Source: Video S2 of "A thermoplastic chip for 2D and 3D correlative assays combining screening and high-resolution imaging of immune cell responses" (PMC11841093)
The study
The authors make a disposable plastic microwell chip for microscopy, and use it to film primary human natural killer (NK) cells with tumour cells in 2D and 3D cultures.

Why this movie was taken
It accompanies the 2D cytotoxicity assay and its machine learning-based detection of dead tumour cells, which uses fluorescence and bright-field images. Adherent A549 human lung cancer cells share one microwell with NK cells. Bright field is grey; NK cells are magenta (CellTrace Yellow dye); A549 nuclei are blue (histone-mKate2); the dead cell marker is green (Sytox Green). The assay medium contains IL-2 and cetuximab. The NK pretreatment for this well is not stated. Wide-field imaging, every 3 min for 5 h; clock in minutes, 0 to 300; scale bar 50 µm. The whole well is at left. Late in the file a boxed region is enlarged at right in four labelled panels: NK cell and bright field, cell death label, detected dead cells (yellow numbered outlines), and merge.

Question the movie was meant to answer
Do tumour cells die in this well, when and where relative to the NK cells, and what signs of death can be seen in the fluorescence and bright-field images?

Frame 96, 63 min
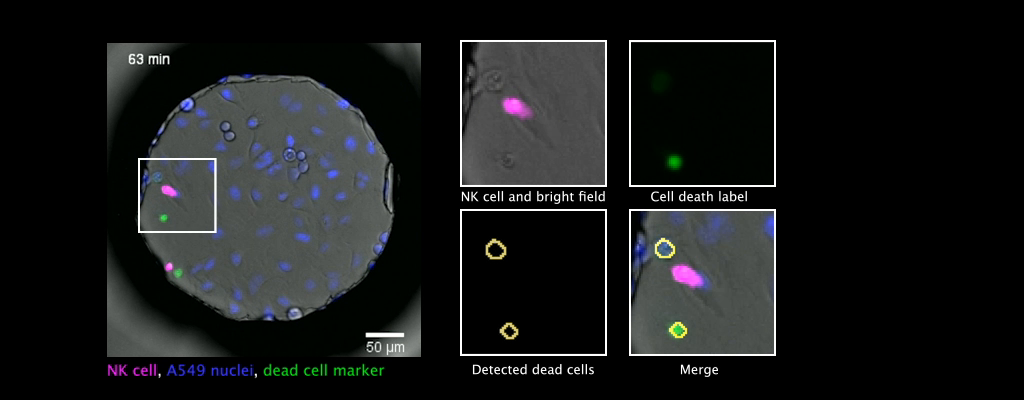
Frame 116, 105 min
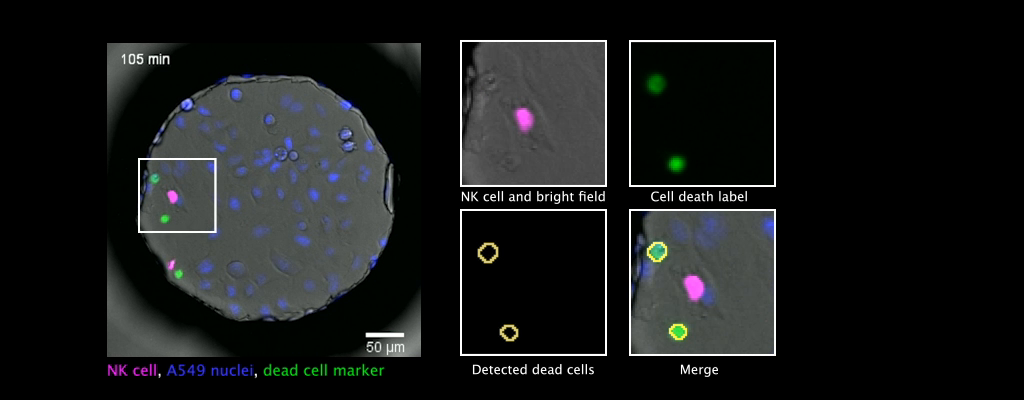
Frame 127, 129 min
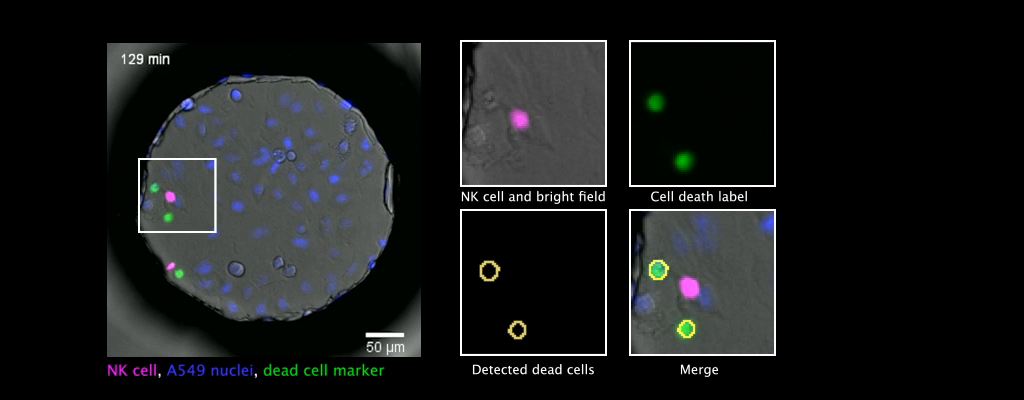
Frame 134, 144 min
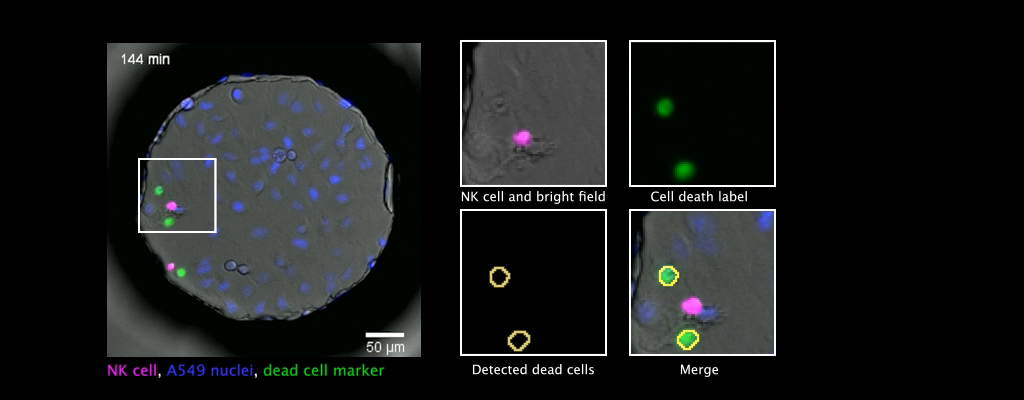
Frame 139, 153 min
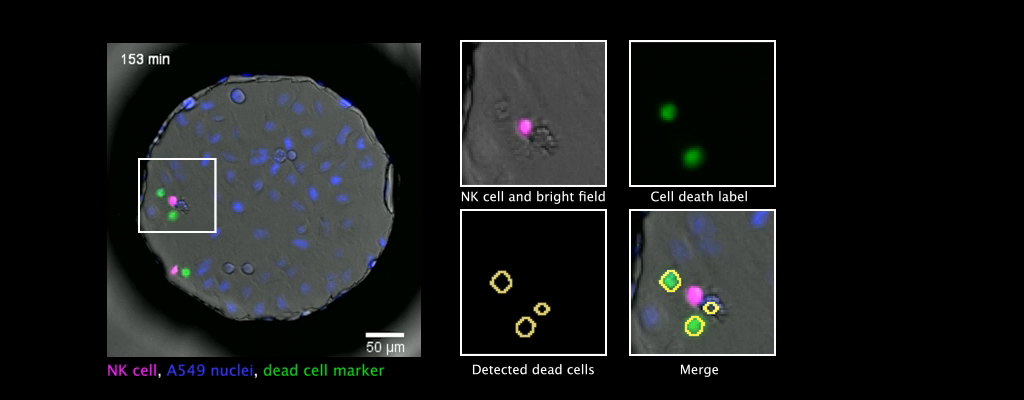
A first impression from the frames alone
Corpses converge and turn together around the NK cell, with living neighbours apparently moving in the same sense. Frames: by eye, the spacing of the two Sytox-positive nuclei falls from about 57 µm at 75-105 min to about 35 µm by 153 min and about 28 µm at 300 min. The line joining them turns by roughly 60-70 degrees, counterclockwise as displayed, mostly between 144 and 246 min. This measure does not depend on image jitter or NK position. The third target's remains turn the same way around the NK cell by more than 90 degrees. The living near-wall A549 nucleus moves along the wall in the matching sense, and nuclei on the opposite side of the cluster drift toward the wall. Earlier notes explained individual shifts by NK tethering. Inference: a swirl or gap-closing flow of the living A549 layer could gather and rotate the debris, with the NK cell carried along. NK traction is the alternative.

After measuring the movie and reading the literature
Dead tumour cells move with their touching neighbours
In one well, the remains of cancer cells killed by a natural killer cell moved closer together and turned, but in two separate steps: one corpse moved in time with a passing living cancer cell, the other with the crumbling third victim, so it was not one swirl of the cell layer.

First, what is missing: nothing here measures force or shows physical links, and the convergence does not repeat. At the second site of the same well, two corpses end farther apart (26.7 to 37.2 µm).

The reported movement in the boxed cluster is real. With the well rim stable to under one pixel, the two Sytox-positive A549 corpses go from about 57 µm apart to 35.5 µm at 153 min and 28.6 µm at 300 min, and their axis turns about 64° counterclockwise. None of 100 living pairs of similar spacing did both. The third target's remains swing 125° around the NK cell.

It is not one event. From 99 to 153 min the upper corpse supplies 22.5 µm of the approach and the lower one 0.3 µm. The upper corpse moves in step with a living A549 cell crawling along the wall (trend-removed r 0.59-0.70) and not with the NK cell (-0.23 to -0.04). They start 10-12 µm apart, and bright field shows the living cell spreading past.

Afterwards the upper corpse is nearly still. The lower one travels about 32 µm, in step with the third target's blebbing remains (r 0.61-0.73, above every time shift) and not with the NK cell (0.06-0.09). Its net direction, however, matches the NK cell well (cosine 0.97), so a slow NK pull on the aggregate remains possible. The steady corpse-debris distance is no proof of a tether, because other pairs are as steady.

A swirl of the living layer is not supported. Local counterclockwise speed is the highest in the well (6.5 µm/h), but half comes from the wall cell, and only 3 of 6 neighbouring nuclei turn. During the lower corpse's travel the wall cell moves the other way.

The second site shows that NK pulling is not required: at 255-261 min 2 corpses jump 25-31 µm together as an adjoining A549 cell rounds and blebs, with the tracked NK cell 80-100 µm away. That NK cell had been near earlier, so it may have caused the death. This is one jump.

The paper's text, Figure 4, mmc1 and mmc6 do not discuss corpse movement in what was read. NK cells staying on dead targets (PMC6122987, PMC1828617) and neighbours crawling under dying cells (PMC7810754) are known. I judge this a new case of known kinds: corpses moving with whichever cell, live or dying, adjoins them. A membrane label would show whether they are attached.

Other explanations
NK traction, alone, moves the aggregate in phase 2: 28%. For: NK touches the debris throughout, net 24 µm upward, cosine with c1 0.97. Against: c1-NK step correlation 0.06-0.09 after trend removal, debris-NK 0.10-0.24. Slow steady pull would escape a step test, so it is not excluded. It does not explain c2's early approach.
Coherent swirl or gap-closing flow of the living layer: 7%. For: highest living tangential speed in the well. Against: 3 of 6 neighbours do not turn, half the speed is one nucleus, and the wall cell runs opposite to c1 during c1's travel (cosine -0.60). Flow limited to the wall cell is part of the preferred account.
Independent wander that happened to coincide: 4%; 0 of 100 living pairs match, but corpses may be looser than living cells.
Drift, defocus or swelling: 1%. Rim drift is under a pixel; c1's area grows 387 to 1016 px, which can bias its centroid by a few µm, not 40.

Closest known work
Nearest opened: PMC6122987 (search-term passages). Same: human NK cells engaging targets through CD16 can stay attached to dead targets for hours, here when shedding is blocked by TAPI-0. Differs: no tracking of corpse movement in the passages read.
PMC1828617 (search-term passages): some NK cells stay attached after lysis; no corpse movement.
PMC7810754 (search-term passages): neighbours of apoptotic MDCK cells extend lamellipodia under and expel the dying cell, crawling toward it at low density. Same class of living-neighbour action; differs in a confluent sheet without NK cells.
PMC4820656, PMC2980494, PMC5562680: listed in search only, not opened.
Left as new: only the measured, step-wise co-movement of earlier corpses with a neighbouring live or dying A549 cell in an NK assay, in one well.

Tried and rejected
Stage drift. A symmetric turn of both corpses: the two move at different times. Whole-patch swirl: 3 of 6 neighbours do not turn. Convergence as a general effect: the second site diverges. Constant c1-debris distance as proof of tethering: dropped, since other pairs are as constant. Raw step correlations replaced by trend-removed ones with shift nulls. mmc4 coupling: too rough. A first crop was off the panel. Ten literature searches, seven listed here, gave no direct match; weak evidence.

